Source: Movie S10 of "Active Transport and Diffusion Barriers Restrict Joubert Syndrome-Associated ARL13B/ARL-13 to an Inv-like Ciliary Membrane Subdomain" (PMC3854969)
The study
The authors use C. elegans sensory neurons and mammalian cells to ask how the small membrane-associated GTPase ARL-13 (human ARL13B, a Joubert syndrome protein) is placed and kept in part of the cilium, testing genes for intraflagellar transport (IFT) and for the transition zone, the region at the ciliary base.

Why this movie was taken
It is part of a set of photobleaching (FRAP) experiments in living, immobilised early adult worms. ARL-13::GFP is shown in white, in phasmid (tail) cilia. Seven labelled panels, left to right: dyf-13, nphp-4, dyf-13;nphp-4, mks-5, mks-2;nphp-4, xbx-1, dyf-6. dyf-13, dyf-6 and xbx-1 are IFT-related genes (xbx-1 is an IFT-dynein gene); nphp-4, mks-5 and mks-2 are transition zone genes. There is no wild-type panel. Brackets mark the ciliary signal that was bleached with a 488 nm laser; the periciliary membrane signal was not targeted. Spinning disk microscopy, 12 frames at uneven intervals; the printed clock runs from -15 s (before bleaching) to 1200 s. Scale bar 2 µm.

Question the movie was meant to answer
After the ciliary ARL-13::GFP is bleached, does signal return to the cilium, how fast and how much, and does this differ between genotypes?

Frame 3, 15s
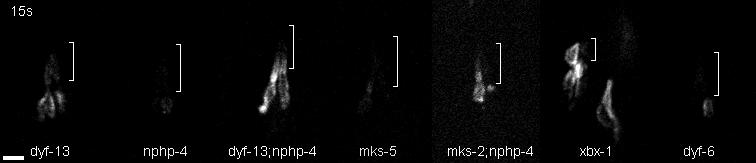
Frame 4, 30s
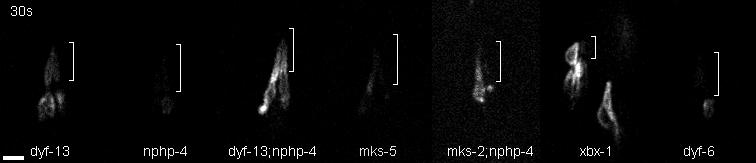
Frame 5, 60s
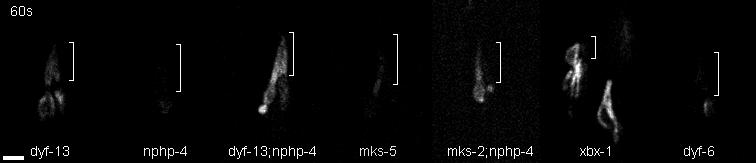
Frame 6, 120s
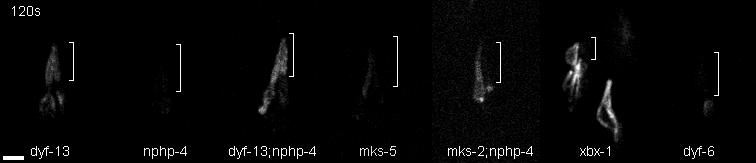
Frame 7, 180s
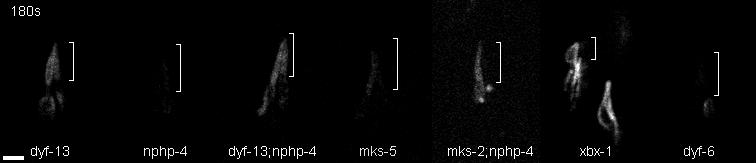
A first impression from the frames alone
ARL-13 crosses and accumulates above a zone that stays almost empty. Frames: both dyf-13 cilia regain ARL-13::GFP while the gap below them stays dim through 1200 s. In the close-up, a faint thin thread joins the larger periciliary ring to its cilium at -15 s and 15 s, and less surely at 180 s, so the gap may hold a narrow, sparsely occupied passage. Known: wild-type ARL-13 is excluded from the transition zone. Inference: low residence there is not the same as a seal. Molecules may pass quickly, in a few rare tracks or on IFT cargo, or be poorly retained there.

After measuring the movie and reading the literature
Protein crosses a ciliary gate that stays dim
In one worm lacking DYF-13, cilia emptied of glowing ARL-13 partly refilled within minutes from the membrane below while the short zone between stayed dim, so few molecules are in that zone at any moment; how they cross was not seen.

What could not be tested comes first. There is no membrane or gate marker, no wild-type panel and no single-molecule tracking, and each movie has one animal. Also, early signal is not conserved: in the first 30 s the cilium gains 11,495 units while the membrane below loses only 914.

ARL-13 normally sits in the ciliary middle segment and avoids the transition zone. In dyf-13 some also sits on the periciliary membrane, with a dim gap between. In the one cilium-bleach movie (one animal, two cilia) the cilium rises from about 1,500 to 22,400 units by 180 s, starting at the base, while the periciliary signal falls from 28,700 to 11,000. The gap holds 1-3% of the signal throughout. Residual ciliary signal is too small to be the source.

Photorecovery matters but is minor: the 0-30 s gain is 11.0% of pre-bleach here, 2.4% when both dyf-13 pools are bleached, 1.4% in nphp-4 and 2.0% in dyf-6.

The gap is not quite empty. A thin signal is above background early and undependable from 600 s. In Movie S9 (1 of 1) the thread vanishes when the periciliary pool is bleached although the cilium is bright, then returns with the ring, so there it is ARL-13 and not glare. But S9 also counts against a simple exchange account: the periciliary share returns to only about 37% of its former value, and ciliary loss greatly exceeds periciliary gain.

Pre-bleach dyf-13 gaps are dim in 3 of 3 movies, with dips from 0.44 to 0.92. mks-5 has little or no dip in 3 of 3. mks-2;nphp-4 still dips. Geometry therefore may explain part of the dimness. dyf-6 dips overlap dyf-13 before bleaching (2 movies), yet the paper reports less exchange in dyf-6; this suggests, but does not prove, that dimness is a poor guide to permeability.

Gap content over flux suggests a stay of a few seconds, order of magnitude only. Diffusion and IFT carriage both fit; rare tracks are not needed and not excluded.

The paper reports the parts: fast dyf-13 exchange, reciprocal curves, mostly absent transition-zone signal, a moderately disrupted barrier. The nearest outside work shows OCR-2 crossing a nearly empty worm transition zone on IFT. What remains is the juxtaposition in dyf-13: a new case of a known kind, of modest interest.

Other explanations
1) Less membrane in the gap (geometry): untested without a marker; may be the main cause of dimness, 30%. Weak evidence against it as sole cause: pre-bleach dip is 0-0.14 in mks-5 (3 of 3 movies) and about 0.1 in dyf-13;nphp-4 (2 of 2 scorable; S11 not scorable). But mks-2;nphp-4 still dips 0.46 (S10) and 0.2 (S9), and these mutations may widen the TZ.
2) ARL-13 left inside the cilium: rejected, 2% (residue 1,494).
3) Photorecovery or dendrite supply: minor, about a fifth of the early gain; 10% that it dominates.
4) Thread is blur plus JPEG: about 60% for S10 from 180 s on; the 0-15 s S10 rise could also include photorecovery; unlikely in S9.
5) This cell belongs to the minority (about 30%, read from Fig S3C) with weak or moderate TZ signal: plausible and compatible.
6) Diffusion versus IFT versus rare tracks: undecided.

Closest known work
Nearest outside the source: PMC9300729 (passages opened): OCR-2 in C. elegans phasmid cilia has very low density in the TZ, yet single molecules cross it on IFT, not by diffusion. Same: a nearly empty, crossed TZ. Differs: a transmembrane channel, not ARL-13, not dyf-13, no FRAP.
PMC3854969 (source, opened): every component of the finding, reported separately. What is left as new is only their juxtaposition in dyf-13 and a rough dwell estimate.
PMC3736543 (passages opened): SSTR3 diffusion 0.25 um2/s within mammalian cilia; not the TZ.
PMC3555713 (opened): earlier abstract of the group, no dyf-13 FRAP.
PMC3936282 (abstract only): Chlamydomonas dyf13 has normal IFT assembly and speed; PMC11043347 (abstract only): IFT cargo entry through the TZ.

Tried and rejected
Withdrawn: using post-bleach dyf-6 dip depth (0.78-0.96) as equal to dyf-13; the scaling test shows dim panels give exaggerated dips. Withdrawn: mks-2;nphp-4 as a filled gap; it still dips. Withdrawn: dwell time as an upper bound. Automatic post-bleach dips in nphp-4 (0.08-1.0) and mks-5 (0.24-0.98) scatter too much to use. Residual-signal and S9-glare rivals rejected. S9 quantitative mass balance failed.

